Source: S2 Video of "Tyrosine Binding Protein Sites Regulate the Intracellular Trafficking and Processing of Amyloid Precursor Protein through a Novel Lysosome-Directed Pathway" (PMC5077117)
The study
The authors use photoactivatable GFP (paGFP) and live confocal imaging to follow amyloid precursor protein (APP) inside SN56 cells (mouse septal neuron x neuroblastoma hybrid, differentiated with dibutyryl cAMP), and test the role of tyrosine motifs in its cytoplasmic tail.

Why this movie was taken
It shows one tail mutant, Y709A, as part of a set with unmutated APP and other mutants. Green: βAPP Y709A-paGFP (last 112 amino acids of APP), dim until irradiated at 405 nm. Red: LAMP1-mRFP, lysosome marker. Blue: GalT-CFP, Golgi marker. Single merged panel, cells at 37°C, optical section about 1 µm. White circles in the first frame mark the initial photoactivation regions drawn over the Golgi; they are not cell structures. Photoactivation alternates with imaging for 15 min (green word 'Photoactivating'), followed by a chase without photoactivation (label 'No Photoactivation'). Images are stated to be every 30 s; no clock is seen in the two frames checked, and total duration is unsure. Scale bar 5 µm.

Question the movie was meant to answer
Where does green signal appear over time during and after photoactivation in the Golgi, and how much, if any, overlaps the red lysosome marker?

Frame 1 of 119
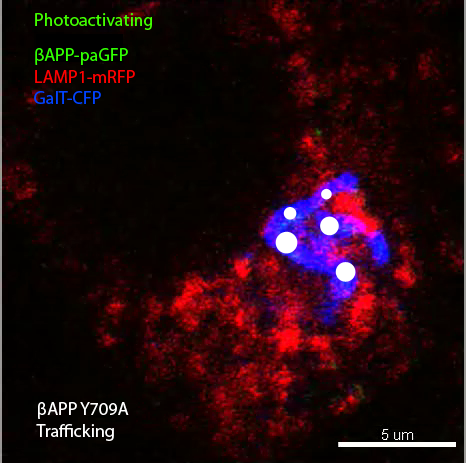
The cell is holding a membrane-sorting station, the Golgi, close to a crowd of lysosomes, and the experiment asks whether a mutant APP passes from one to the other. Normally APP is made in the ER, modified in Golgi cisternae and sorted at the trans-Golgi network into carriers bound for the plasma membrane, endosomes or lysosomes. Adaptor complexes make that choice by reading short tail signals; Tyr709 probably belongs to such a tyrosine-based signal, so alanine there could weaken adaptor binding and redirect or delay APP. Photoactivation in the Golgi tags only the APP present there, giving a pulse whose exit can be followed without the older pool elsewhere.

At this starting point the Golgi is a compact, folded ribbon marked by GalT-CFP, with the activation targets placed along it. LAMP1-mRFP marks many irregular lysosomes and late endosomes, mostly clustered on one side of the Golgi, with one large group pressed against its folds. Where LAMP1 and GalT already overlap, the organelles may simply lie within the same 1 µm section, or LAMP1 may be in transit through the Golgi. Almost no activated APP is detectable, only faint specks, some beside peripheral LAMP1 structures, which set the background against which later lysosomal arrival must be judged.

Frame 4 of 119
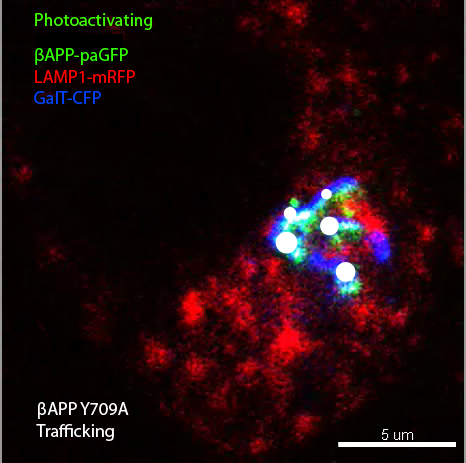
Photoactivation has revealed a substantial pool of mutant APP in the Golgi, so losing Tyr709 does not stop the protein from reaching this compartment. The APP signal appears in the first image after the start and then changes little in overall extent, as expected if light switched on protein already resident there. It overlaps GalT around the targets, while the far arm of the ribbon stays almost free of it. Exchange along the ribbon is therefore limited so far, or that arm is a separate stack.

Some APP lies just inside the GalT-marked folds, perhaps in trans-Golgi network membranes. By the current frame, a small APP-rich spot without obvious GalT sits against the outer edge, possibly a budding carrier, though no departure is visible. APP overlapped the Golgi-adjacent LAMP1 cluster from its first appearance, so activation or crowding within the optical section could explain this as well as rapid delivery. The more distant lysosomes show no clear APP gain.

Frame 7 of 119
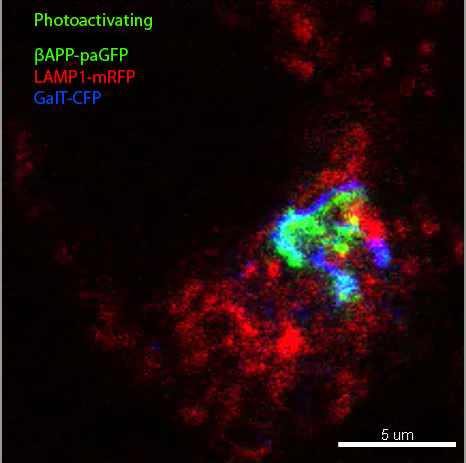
Mutant APP is building up on the inner, concave side of the Golgi, where it now fills much of the space between the folds, while a GalT-rich rim with little APP persists along the outer edge. Repeated activation adds to this pool. Some of it may be entering adjoining membranes such as the trans-Golgi network or nearby endosomes, but the apparent separation from GalT is poor evidence of that: GalT has fallen to a little over half its starting level in the targeted fold while the untargeted far arm keeps all of its own, so activation light is probably bleaching CFP and unmasking APP.

A compact APP spot within the folds comes to overlap LAMP1 and stays that way in the current frame, and another overlap lies against the neighbouring LAMP1 cluster. Early delivery to a late endosome or lysosome is possible, but so is stacking within the section. The outer APP spot does contain GalT and stays attached, which weakens my budding-carrier suggestion. The far Golgi arm remains nearly free of APP, as do the distant lysosomes, even as these shift or leave the focal plane.

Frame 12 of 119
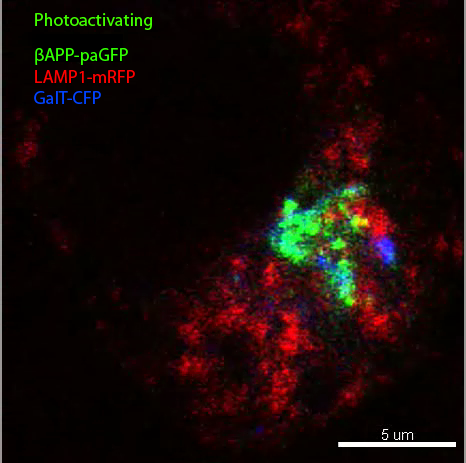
Mutant APP is still accumulating in the Golgi area, and some now appears in a small structure just outside it. The Golgi arm nearest the lysosome crowd gains APP, especially at its tip. Beyond that tip, a separate APP spot overlapping LAMP1 appears, persists for several images, then fades to a trace. It is probably a carrier or late endosome that received APP, but its departure from the tip was not seen, and it may have left the focal plane.

APP also persists at the edge of the Golgi-adjacent LAMP1 cluster, which favours a stable association there. The compact spot within the folds loses most of its LAMP1 overlap, weakening my delivery reading. GalT keeps fading where APP was activated, to about a third of its starting level, while the untargeted far arm holds nearly all of its GalT, as expected if activation light bleaches CFP. That arm is still APP-poor, although a faint APP signal is beginning to show in it. Distant lysosomes remain without clear APP.

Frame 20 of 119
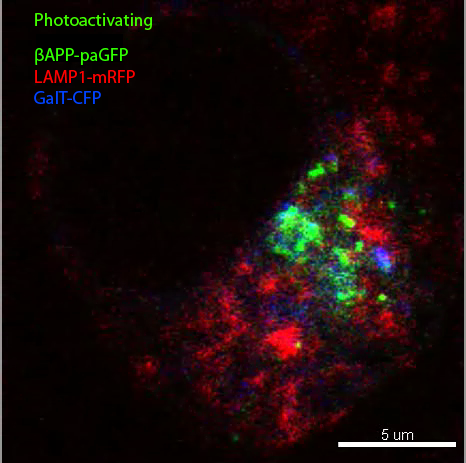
Mutant APP now appears to be leaving the Golgi in discrete carriers, so losing Tyr709 does not block exit. The main APP pool becomes patchier and about a tenth dimmer despite continued activation, while compact APP spots accumulate around it: several along the side facing the dark, probably nuclear, region, and others beyond the tip of the arm nearest the lysosome crowd. At that tip, small spots appear repeatedly beside the arm, and one now lies clear of it, which fits budding, though image spacing is too coarse to prove a single detachment. GalT in this arm also becomes fainter and more diffuse, so bleaching or a focal shift could contribute to the dimming.

Most outlying spots carry little LAMP1, suggesting transport carriers or early endosomes. However, one reaches the edge of a large LAMP1 cluster away from the Golgi and stays there for two images, the first clear APP contact with the distant lysosomes; it could be docked or delivered. Spots beside the Golgi-adjacent LAMP1 cluster still overlap it partly. The untargeted far arm is slowly gaining APP, though it holds less than the activated fold, so APP may be spreading along the ribbon or arriving in carriers.

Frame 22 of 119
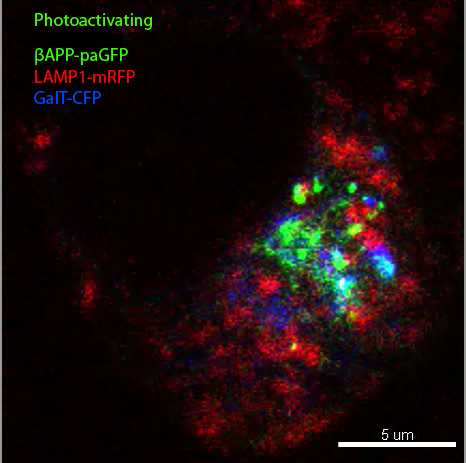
The cell still keeps much of its mutant APP in the Golgi while some occupies separate compartments around it. The main pool nearly vanishes and then returns within two images, with different APP-rich bodies visible in between. That is too fast and too reversible for emptying and refilling, so the section probably moved through the organelle. The Golgi dimming I linked to exit in the last note is therefore weaker evidence of APP loss.

The far Golgi arm, which had been gaining APP slowly, now overlaps it over about half its length. APP may have spread through ribbon connections, arrived in carriers or been activated there directly, but the arm also looks larger after the section moved, so another depth of the same arm could account for the sudden part of the gain.

The APP spot at the distant LAMP1 cluster is seen again, which favours docking or delivery over a chance pass. Toward the nuclear side, one compact APP body touches LAMP1 while its neighbours show almost none, so the outlying compartments appear mixed. Most LAMP1 structures still lack APP.

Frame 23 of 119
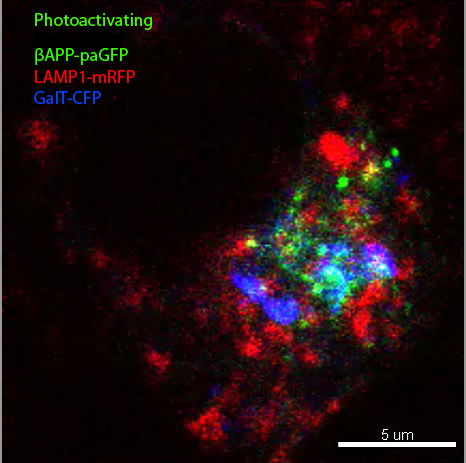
The section now cuts the Golgi at a different depth and reveals a GalT band on the nuclear side that was not seen before, with little APP in it. The band appears at full strength within one image, while the activated fold breaks into faint APP specks and a large LAMP1 body comes into view near the upper lysosome group, so movement of the section explains the change far better than membrane growth or APP exit. The band lies outside the original activation targets, which may be why it holds so little APP; slow exchange with the rest of the ribbon would look the same.

The far arm of earlier frames, now the outer of three GalT elements, keeps APP over nearly half its area through this shift, which favours real APP content there. A central GalT element is rich in APP.

Outside the Golgi, several compact APP spots near the upper lysosome group carry little LAMP1, including one beside a large LAMP1-filled body, and fit carriers or endosomes. Another patch there overlaps LAMP1, as does a spot at the nuclear side, so some late endosomal delivery remains possible. The APP spot at the distant LAMP1 cluster is no longer seen, so stable docking or delivery is less certain than I suggested, although it may have left the section. Most LAMP1 structures remain APP-free.

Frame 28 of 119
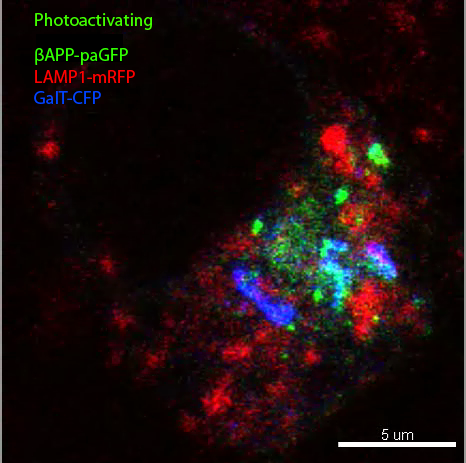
The cell is collecting mutant APP into larger compartments outside the Golgi that mostly lack LAMP1, which fits early endosomes or large carriers better than lysosomes. Near the upper lysosome group, a patch overlapping LAMP1 brightens and enlarges over the first two images, then ends as an APP-rich body with little LAMP1 beside LAMP1-filled neighbours. Small carriers may be fusing with it, but no fusion is resolved. At the nuclear side, the APP spot that overlapped LAMP1 fades, then a compact body with little LAMP1 occupies about the same place. Both changes weaken my delivery reading at these two sites: the overlap was probably contact or stacking, unless different bodies replaced each other.

The three GalT elements keep their arrangement, so a large focal shift is less likely this time. The central element still holds APP and the outer element keeps it over about half its area, while the newly exposed nuclear-side band stays APP-poor. APP has therefore reached some unmarked Golgi membrane but not all of it. Small APP overlaps persist near other LAMP1 clusters, but most lysosomes show no clear gain.

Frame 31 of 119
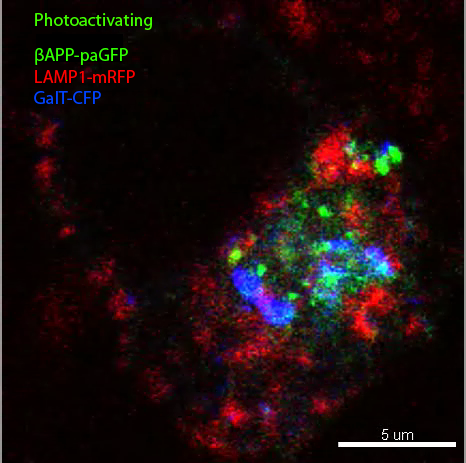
The cell keeps its mutant APP in separate Golgi domains and compact post-Golgi bodies, with no lasting build-up in lysosomes. Near the upper lysosome group, the large APP body resolves into lobes, dims, then appears as two bright bodies with a small GalT-rich element against them. That recovery within one image favours movement through the section over loss and refilling. The adjoining GalT suggests a Golgi fragment or Golgi-derived carriers, so my early endosome reading of this site is less secure.

At the nuclear side, a small APP spot persists and, in the current frame, brightens while overlapping LAMP1 again. It may be contacting or entering a late endosome, but overlap here has already come and gone. The small overlap in the Golgi-adjacent LAMP1 cluster is no longer evident.

APP stays concentrated beside the central GalT element and over about half of the outer element, while the nuclear-side band remains mostly APP-poor, so APP is unevenly shared among the Golgi elements in this section.

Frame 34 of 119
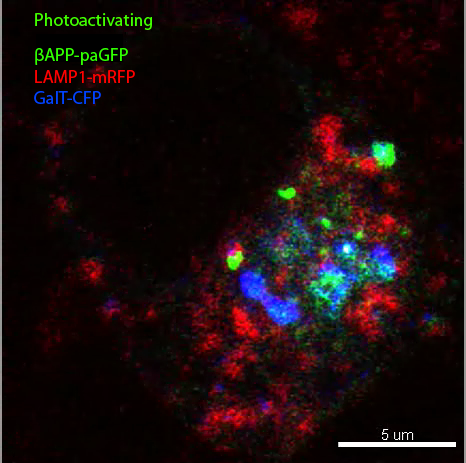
The cell continues to hold mutant APP in the Golgi while small APP carriers turn over quickly around it. Two specks beside the nuclear-side GalT band disappear within one image, and a bright, elongated body without LAMP1 appears near the nuclear edge. A fainter spot lay about 1 µm away one image earlier, so this may be one moving carrier, but a new arrival is equally possible.

Near the upper lysosome group, the two APP lobes become one compact body whose core now overlaps GalT. This strengthens the Golgi fragment reading and makes my early endosome suggestion less likely; LAMP1 lies mostly beside it.

At the nuclear side, APP overlaps LAMP1 more strongly for two images, then sits partly apart beneath a LAMP1 cap. That persistence favours a docked pair or a late endosome with separate membrane domains over a chance pass, though delivery is unproven. The nuclear-side GalT band and most other lysosomes still lack clear APP.

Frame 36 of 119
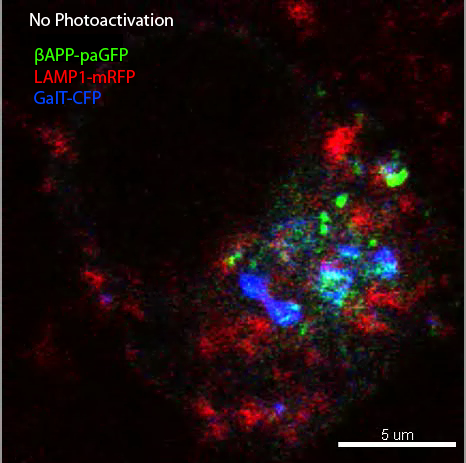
With photoactivation over, the cell is now moving a fixed pool of visible mutant APP, so gains elsewhere should reflect redistribution rather than fresh activation. Much of that pool remains in the central and outer Golgi elements. The nuclear-side GalT band now carries a small APP patch at its lower lobe, seen in two successive images at slightly different places; this may be a carrier against it or limited entry.

The bright body at the nuclear edge disappears as a similar LAMP1-poor body appears about 2 to 3 µm away, closer to the upper lysosome group, and stays there. One carrier moving along a microtubule could cover this distance between images, but identity is uncertain. A neighbouring APP spot becomes a close pair.

At the upper site, APP shifts into a crescent beside GalT, so the single Golgi fragment reading I favoured is less secure; separate domains or touching compartments fit too. The nuclear-side APP–LAMP1 pair fades to specks, weakening stable docking. Most lysosomes still lack APP.

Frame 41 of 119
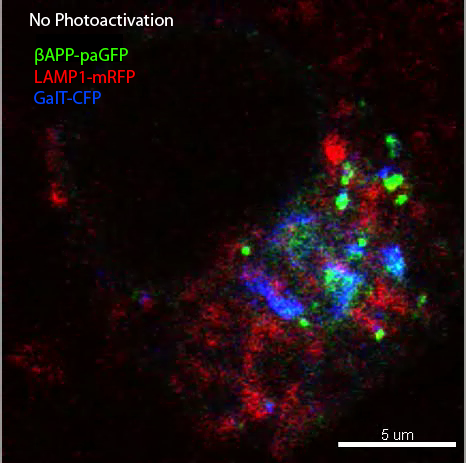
The cell is now distributing its mutant APP among several compact post-Golgi bodies. With no fresh activation, this is redistribution or a change in what lies in the section. At the upper site, the APP crescent becomes a lobed mass, then two bodies and finally three, with GalT against the largest. This stepwise separation fits fission or a cluster of touching carriers drifting apart better than one stable Golgi fragment. The neighbouring bright body stays in place but comes to overlap GalT, so it may carry Golgi membrane or lie against a small Golgi element.

At the nuclear side, APP condenses into a round, persistent spot with little LAMP1, arguing against lasting lysosomal delivery there. A new spot persists at the edge of the Golgi-adjacent LAMP1 cluster, overlapping it only partly.

The APP patch on the nuclear-side GalT band fades while a spot persists just off its tip, favouring a nearby carrier over entry. The central Golgi element still holds much APP, so exit is slow or incomplete.

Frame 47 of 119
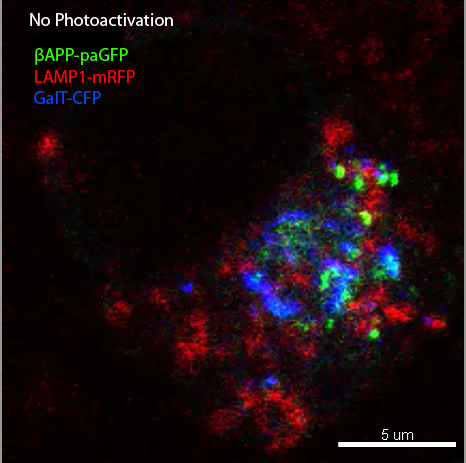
The cell keeps rearranging its post-Golgi APP bodies, and a few now overlap LAMP1 more clearly. At the upper site, the separate bodies multiply, gather into one compact mass, then lengthen and split into two smaller ones, the inner overlapping GalT. This reversible grouping fits touching carriers or repeated contact better than the one-way fission I considered, although fusion and fission are not excluded. The bright body nearest the Golgi persists, shifts toward this group, then fades to a diffuse trace, so it has moved, dispersed or left the section.

Between this site and the Golgi, a small spot appears beside a LAMP1 strand and overlaps LAMP1 in the last two images. It is probably docked at, or part of, a late endosome, but delivery remains unproven. The nuclear-side spot overlaps LAMP1 briefly and is then lost, so its fate is unclear.

Central and outer Golgi elements still retain APP, the nuclear-side GalT band stays poor in it, and most lysosomes show no gain: exit remains incomplete.

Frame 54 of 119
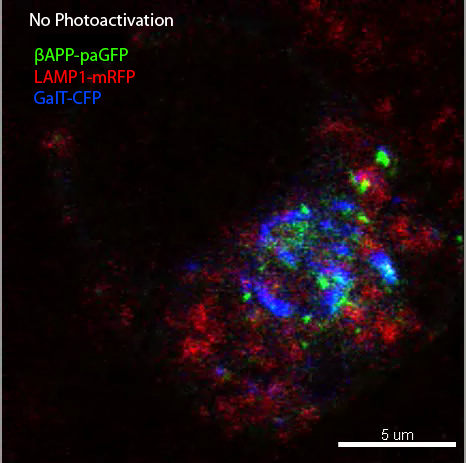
The cell keeps the mutant APP cycling through mobile bodies outside the Golgi, while GalT returns along the upper Golgi fold that was originally activated. Its rim, almost lost since the section shifted, sharpens into a clear curve as the nuclear-side band shrinks by about a quarter. The section is probably drifting back toward its earlier depth; unbleached GalT spreading into the fold along the ribbon could add to this.

At the upper site, two bodies briefly overlap LAMP1, then most vanish within one image while GalT remains there, so these APP bodies are probably separate from the nearby Golgi fragment. APP returns as a bright body with little LAMP1, GalT at its edge in the current frame, beside a smaller patch overlapping LAMP1. Movement through the section could explain the loss and return.

The spot between this site and the Golgi stays in place but mostly loses its LAMP1 overlap, which weakens my late endosome reading and suggests a tethered carrier or early endosome. The spot beside the Golgi-adjacent LAMP1 cluster is gone.

A new APP spot sits on the upper Golgi fold for several images and becomes less GalT-rich, possibly an exit site, though nothing detaches. The central and outer elements keep most of their APP; most lysosomes still show no gain.

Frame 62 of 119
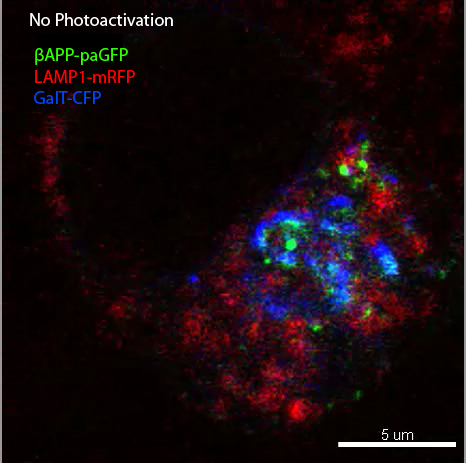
The cell is concentrating mutant APP into one compact body inside the curve of the upper Golgi fold. APP there starts as a diffuse mesh, gathers into a streak about 1 µm long that shortens and lengthens again, then rounds up into a bright spot with little GalT or LAMP1. With activation over, this may reflect APP collecting in a trans-Golgi network domain or forming carrier. However, GalT along this fold is strengthening while the nuclear-side GalT band fades, so the section is probably still drifting toward the fold and could be bringing the body into view; it has not left the fold. The spot I called a possible exit site on the outside of this fold vanishes and reappears only briefly, so that reading is weaker.

At the upper site, APP bodies again group over LAMP1 membranes and separate; the two now bright lie among LAMP1 and partly overlap it, which suggests contact more than lasting delivery. Below the Golgi, an APP spot appears on a LAMP1 body and is seen there in seven successive images, about 3 min, overlapping it in most of them before fading. That is the longest contact with a lysosome away from the Golgi so far and fits docking or delivery, though of very little APP. The central element loses its bright APP spot but keeps diffuse APP. Most lysosomes still show no gain.

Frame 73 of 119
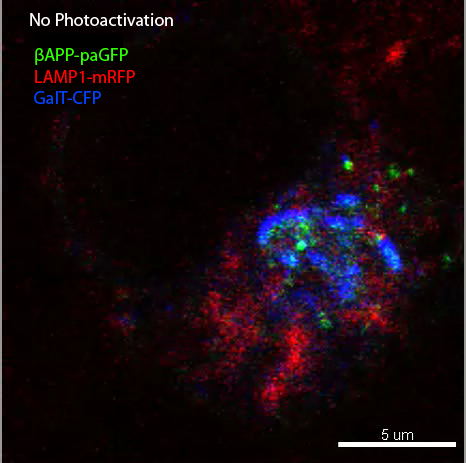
The cell now appears to be slowly draining mutant APP from the central Golgi element without filling its lysosomes. APP there falls by about a third while GalT in the remaining membrane dims only slightly, which supports gradual exit, although bleaching of activated paGFP could contribute. The outer element, the far arm of earlier frames, holds its APP at about the same level. The nuclear-side GalT band disappears over the same interval, so the section is still drifting and may account for part of the change in the central element.

The compact APP body inside the upper fold stretches toward the rim once early on, rounds up again in about the same place, and gains GalT overlap in the last three images. A stable trans-Golgi domain, or a body held against one, now fits better than the forming carrier I suggested.

At the upper site, the paired bodies give way to a single bright one that overlaps LAMP1 most strongly late in the interval, then sits beside GalT with little LAMP1. This again looks like brief contact or different bodies passing through. Several small, LAMP1-poor spots now lie farther outward, probably carriers or endosomes. The LAMP1 membranes below the Golgi regroup into an elongated cluster, still without clear APP.

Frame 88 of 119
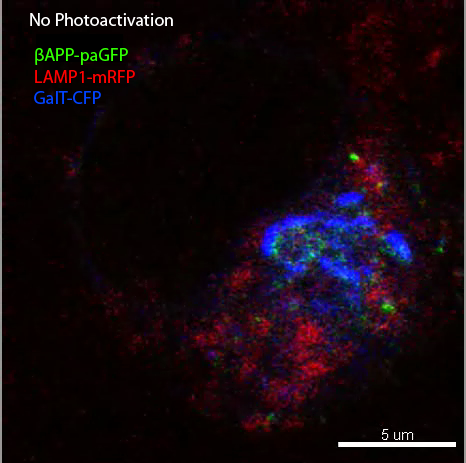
The cell is dispersing the compact APP body inside the upper Golgi fold, so the stable trans-Golgi domain I favoured last time no longer fits well. The body holds its place at first, then stretches into a short two-lobed streak, fades, and leaves only diffuse APP in the current frame. The surrounding GalT fold stays bright, so a large focal shift is unlikely. The stretching could be a tubule forming and breaking into carriers, but no piece is seen leaving, and spreading within the membrane or slight movement out of the section would look similar.

Beside the outer Golgi element, a small APP spot persists through the later images and brightens among LAMP1 membranes. It overlaps them only partly, which suggests docking or a neighbouring endosome. At the upper site, APP bodies regroup along a LAMP1 cluster, ending as one compact body at its edge. The LAMP1 membranes below the Golgi break into looser clumps; one faint APP speck is seen at the edge of a clump for about five images, then fades, so contact can last a few minutes but lasting lysosomal accumulation is still not evident.

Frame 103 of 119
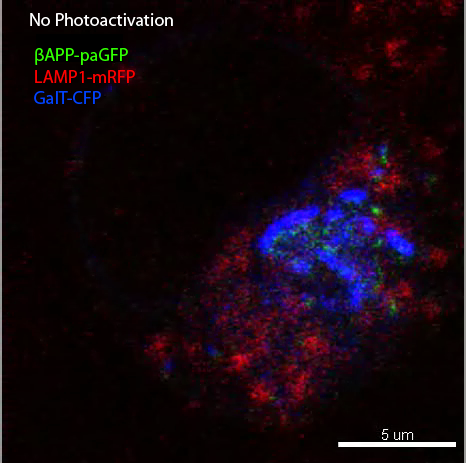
The cell is running down its remaining visible mutant APP, and its lysosomes are not gaining what the Golgi loses. APP inside the upper fold thins to a faint mesh while GalT in the adjoining folds stays strong, which again supports gradual exit over a simple focal shift, though paGFP bleaching could add to it. Export may still be under way: one compact APP spot, then a close pair, appears between the upper fold and the central element and is gone by the current frame. The spots could be carriers forming and leaving, but no departure is seen.

The APP spot among LAMP1 membranes near the outer element lasts for the first few images with little overlap, then is lost; only a faint streak lies there now. The docking I suggested was therefore brief at most. At the upper site, an APP body touches LAMP1, then sits against a small GalT element and fades. The large LAMP1 cluster below the Golgi loosens and rearranges, still without lasting APP.

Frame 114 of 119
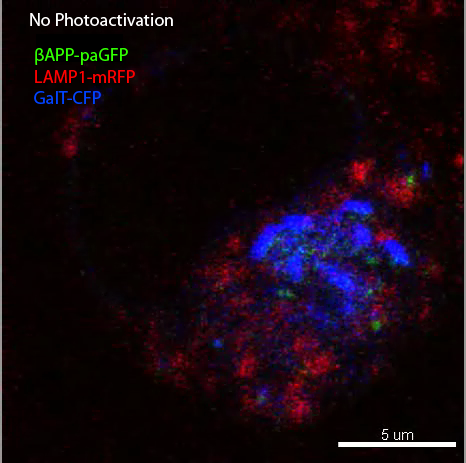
The cell still has a few compact APP bodies travelling among its lysosomes, while the faint APP mesh in the Golgi changes little, so any export is now slow or masked by noise. At the upper site, an APP body brightens within the LAMP1 cluster, then lies beside small GalT elements, and ends at the edge of a LAMP1 body as the cluster separates in two. If this is one body, it has kept contact without merging, as a docked carrier or endosome might. Its return also means the fading I reported there was not a lasting loss.

APP spots recur between the central Golgi element and the lower LAMP1 cluster, and near the outer LAMP1 membranes, where one compact spot is now clear. These could be carriers or endosomes crossing the section. A spot within the lower LAMP1 cluster is gone by the current frame, so even that overlap gives no sign of lasting delivery, and most lysosomes remain without APP. Degradation or quenching of paGFP inside lysosomes could still hide some arrivals.

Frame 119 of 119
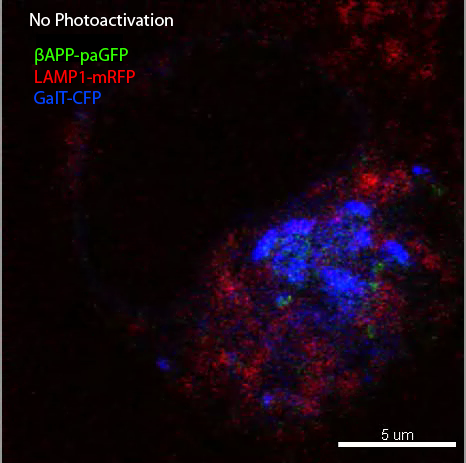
By the end of the movie, the cell still holds a little mutant APP in its Golgi and in small bodies nearby, with no lasting build-up in lysosomes. At the upper site, an APP body brightens at the outer edge of a LAMP1 structure, shifts beside a small GalT element, then fades, leaving only a faint speck farther out. If it is one body, it touched the lysosome and separated without delivering all its APP; a change of focus could explain the fading.

The spot between the Golgi and the lower LAMP1 cluster stays in place throughout and gains a small GalT neighbour, so a tethered carrier or Golgi fragment fits better than the crossing carrier I suggested. APP specks in the lower LAMP1 cluster are brief. The Golgi mesh barely changes.

Overall, Y709A leaves the Golgi slowly or incompletely, and its LAMP1 contacts are mostly transient. How far this differs from unmutated APP needs the companion movies, and loss of paGFP signal inside lysosomes remains possible.

